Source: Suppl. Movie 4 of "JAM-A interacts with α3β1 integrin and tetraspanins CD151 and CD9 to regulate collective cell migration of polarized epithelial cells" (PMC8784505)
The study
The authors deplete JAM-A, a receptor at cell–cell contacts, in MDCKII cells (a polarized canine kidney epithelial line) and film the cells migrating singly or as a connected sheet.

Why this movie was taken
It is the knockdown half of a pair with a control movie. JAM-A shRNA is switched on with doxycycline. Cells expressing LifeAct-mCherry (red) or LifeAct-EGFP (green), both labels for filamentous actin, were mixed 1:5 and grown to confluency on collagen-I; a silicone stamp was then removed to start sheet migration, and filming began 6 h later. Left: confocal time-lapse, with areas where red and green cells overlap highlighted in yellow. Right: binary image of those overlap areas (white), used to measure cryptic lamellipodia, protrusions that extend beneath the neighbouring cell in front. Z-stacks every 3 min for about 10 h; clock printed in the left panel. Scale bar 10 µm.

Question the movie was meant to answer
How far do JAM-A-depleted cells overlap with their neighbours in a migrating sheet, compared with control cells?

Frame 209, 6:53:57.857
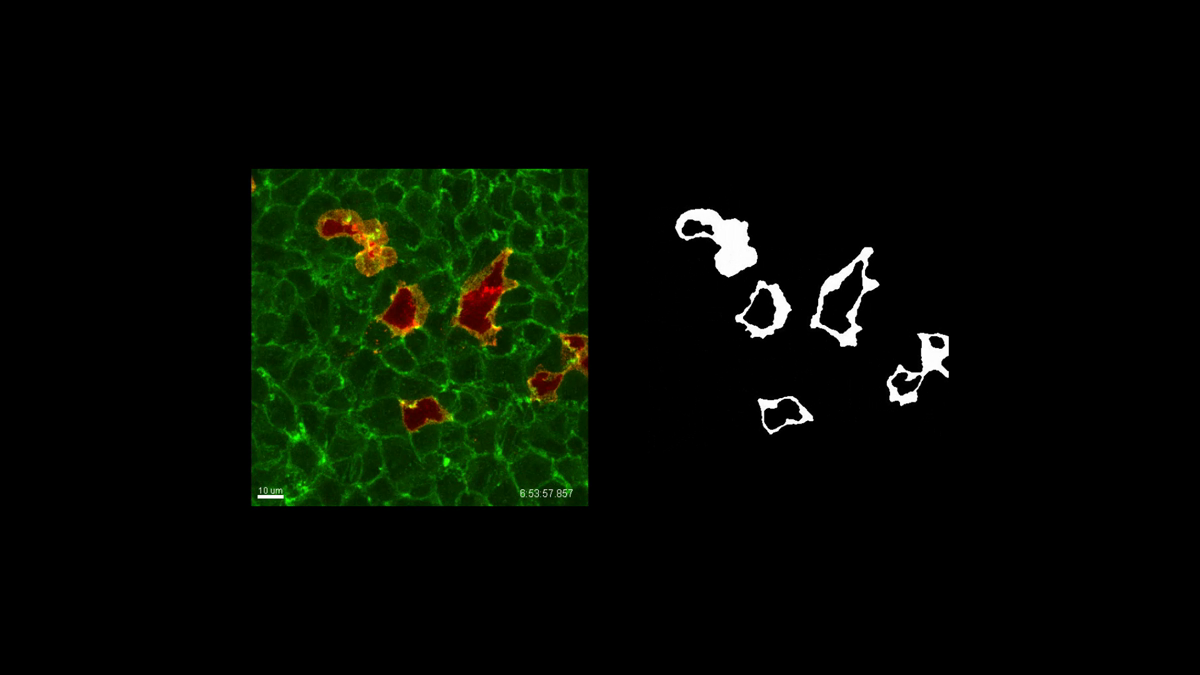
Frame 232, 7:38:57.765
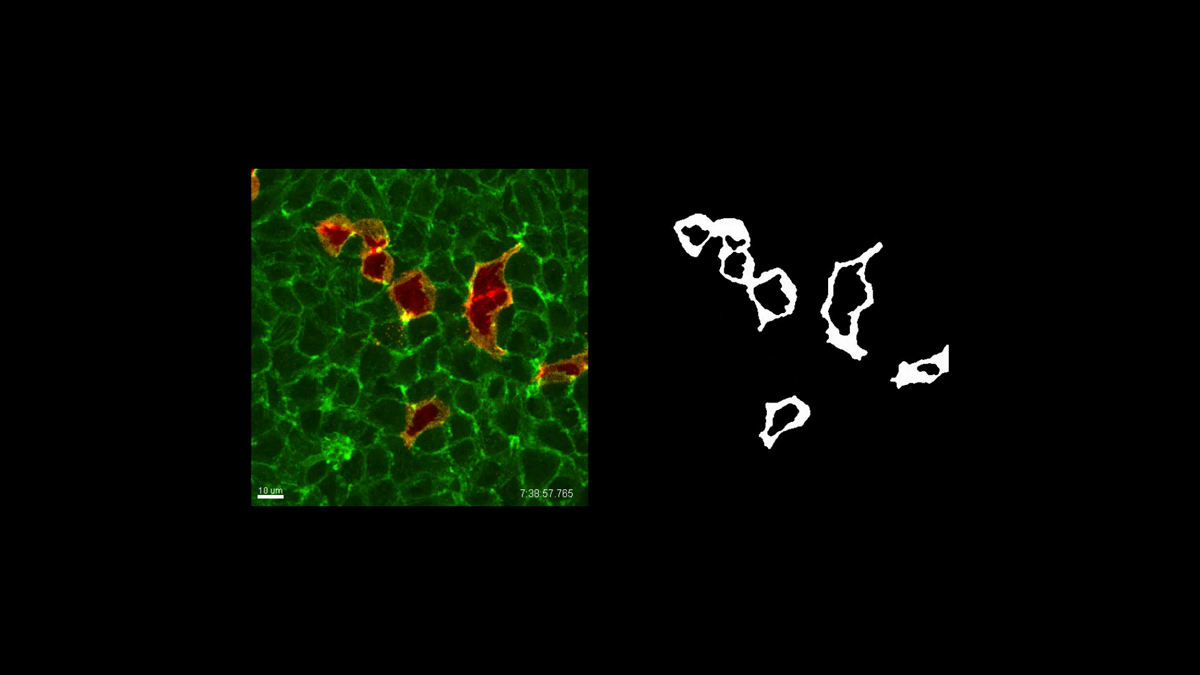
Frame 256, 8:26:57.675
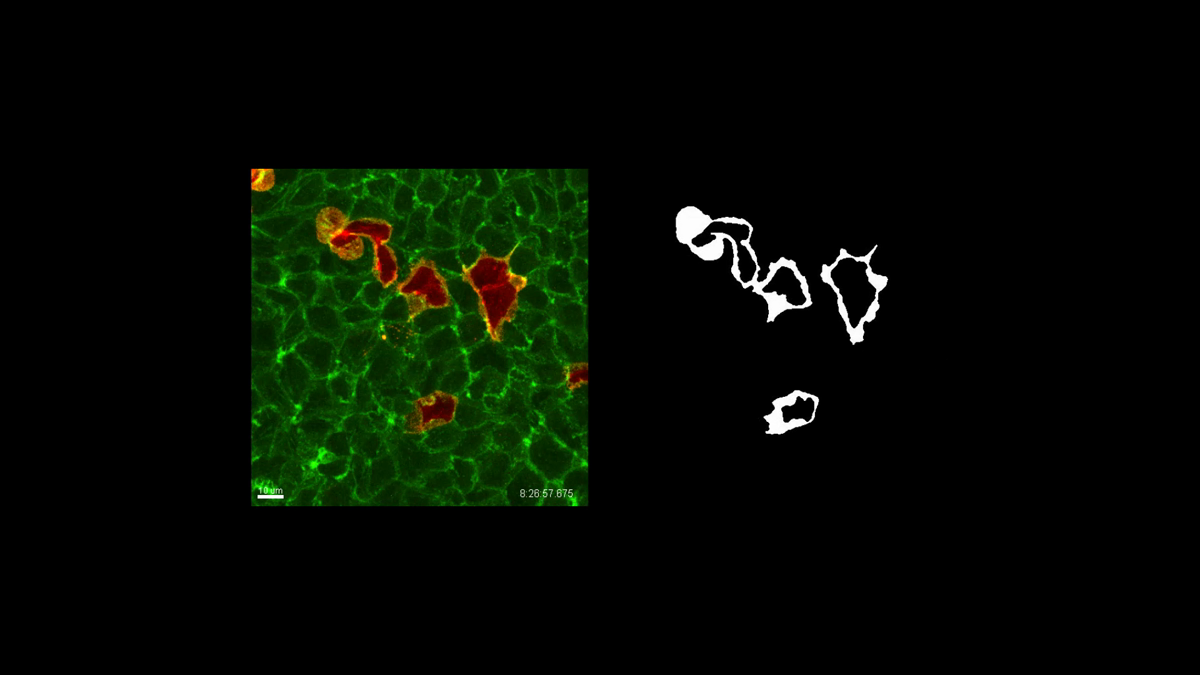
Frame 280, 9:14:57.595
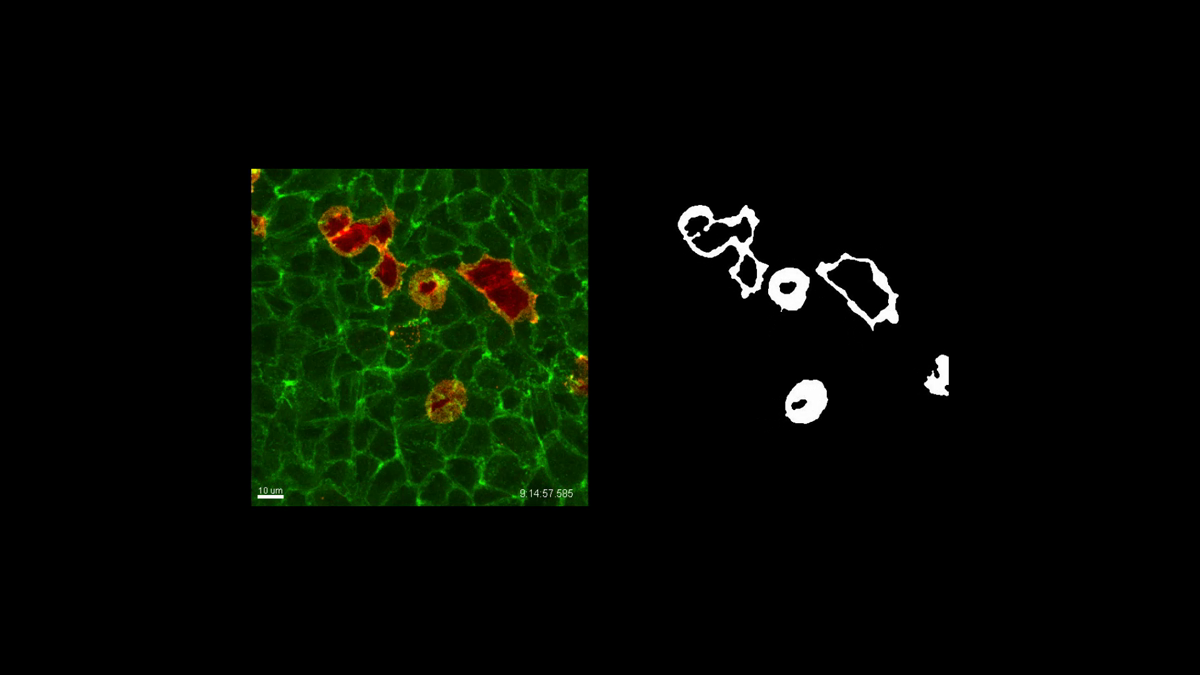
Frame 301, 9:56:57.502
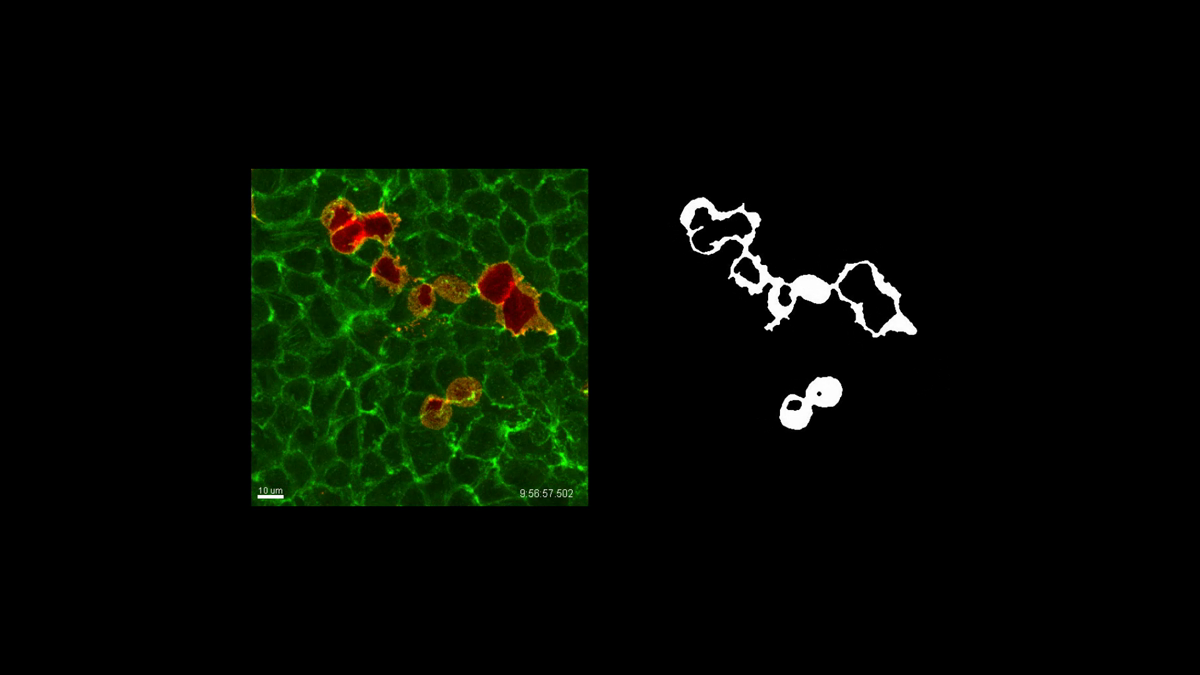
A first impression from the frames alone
Overlap closes over mitotic cells from the rim inward, as if neighbours fill the basal space beneath them. Seen: in the later divisions the non-overlapping core shrinks to a small, roughly central hole over about 20-30 min (about 6:30-6:54, 7:48-8:12, 9:06-9:27, 9:06-9:36), then disappears around the split and later re-forms. The two early divisions near the gap are also almost fully masked. Established: mitotic cells round up and give up much of their basal area. Inference: neighbours send lamellipodia under the rounded cell from all sides, keeping the sheet sealed. A bulging cell overhanging its neighbours should mask mainly the rim, so loss of the centre is harder to explain by overhang alone. A projection of neighbour actin above the cell, or a threshold effect as mCherry signal changes on rounding, could still do it. The notes report the masking, but the centripetal order and shared timing make it a testable closure process.

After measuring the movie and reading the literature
Neighbours' actin fills in under dividing cells
In all six dividing cells followed in this moving sheet, the patch free of neighbour signal shrank to almost nothing in about 15–20 minutes as the cell rounded up, probably because neighbours moved, or were drawn, into the space it gave up; the depth and the mechanism were not seen directly.

What is untested comes first: no side view of a dividing cell exists in the public files, and nobody blocked protrusion in the neighbours. So where the green signal lies, and what drives it, are inferred.

What is seen is clear. In an interphase red cell a core holds no green neighbour signal anywhere in the projection. In six of six dividing red cells of this movie the core closed from over 40% to under 6% of the tracked area in 14–20 minutes. It re-opened after the split in the three cells quoted. In the lower cell before rounding the core had a median of 42% over 219 frames; one isolated frame read zero, possibly a mask break.

My first version said the outline stayed constant. That was wrong: a circular window capped it. Without the window, the two isolatable cells shrink, by 36% and 17%, while their cores shrink by 83% and 95%. Overhang, which should enlarge the outline and spare the centre, therefore still fails as the sole cause in those two; four touching cells were not tested.

The raw green display agrees at four cut-offs, and interphase cores stay green-negative at high red. Against this, red and green are correlated inside the overlap, red steps up at the mask edge, and mean red rises at closure, so some of the green may be display highlighting.

Order was tested in four cells: deeper core persisted longer in all, strongly in one (0.83), weakly in another (0.33). The hole was central in one of six and off-centre in five. 'From the rim inward' holds; 'from all sides' mostly does not.

Green strands entering the footprint, and stripes like stress fibres in one cell, favour material beneath. They do not separate active lamellipodia from neighbours passively drawn in by a shrinking base.

Elsewhere, the one measurable division in knockdown Movie 6 closed. In control Movie 5 one of two closed and the other stopped near 19%, both touching red cells. That is eight of nine measured divisions, and no JAM-A effect can be claimed.

The paper does not mention division here, and its overlap average has no stated exclusion of mitoses (Figs 3, 6 and 7). The nearest known result is mitotic loss of basal area in organoids; basal sealing under extruding MDCK cells is similar. What remains new is the two-colour view and timing in a migrating MDCK sheet: a new case of a known kind.

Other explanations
1. Passive basal contraction: the shrinking mitotic base draws attached neighbours in, with no protrusive drive. Fits the shrinking outline and rim-inward order; basal diminution is reported in organoids. Not separable in these data; about 45%.
2. Neighbour actin above the rounded cell: a projection cannot exclude it. Stress-fibre-like stripes in one cell argue against; mitotic MDCK cells usually bulge apically (established knowledge); about 8%.
3. Overhang of the bulging cell alone: predicts a growing outline and a surviving centre. Outline shrinks in 2 of 2 and the centre is lost; about 4%. Not tested in the four touching cells.
4. Threshold, bleed-through or highlight artefact: mean red rises at closure (121→137, 80→105) and red–green correlation is high, which are for it. Against: interphase cores stay green-negative at higher red, four cut-offs agree, green strands do not mirror red. About 8%.

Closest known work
Nearest: PMC12324399 (opened by passages), mouse intestinal organoids and a vertex model: the mitotic cell progressively disappears from the basal plane, rosettes form, daughters reinsert. Same: basal area lost and regained at mitosis. Left as new: two-colour neighbour-actin entry in a migrating MDCK sheet, its 14–20 min timing, and that it enters the cryptic-lamellipodia measure.
PMC7810754 (opened by passages): MDCK neighbours seal beneath an extruding cell with basal lamellipodia. Same line and geometry; differs: extrusion, not division.
PMC4696517 (opened by passages): MDCK mitotic rounding against micropillars; no neighbour invasion in passages read.
PMC8784505 (source): cryptic lamellipodia, no mitosis.

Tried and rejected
Constant outline: my first reading, withdrawn; it came from a circular window, and the unwindowed outline shrinks. Never below 16% in interphase: withdrawn; unwindowed, 1 of 219 frames reads zero. Linear bleed-through: rejected. Single-threshold effect: rejected. Perfectly centred closure: not upheld, off-centre in 5 of 6. Chroma mixing as sole cause of red–green correlation: not upheld, persists at low spatial frequency; highlight overlay not excluded. Unwindowed tracking of 'behind' fails from f284 when it merges with neighbours. Control v knockdown contrast: not claimed. Two first crops missed the cells.

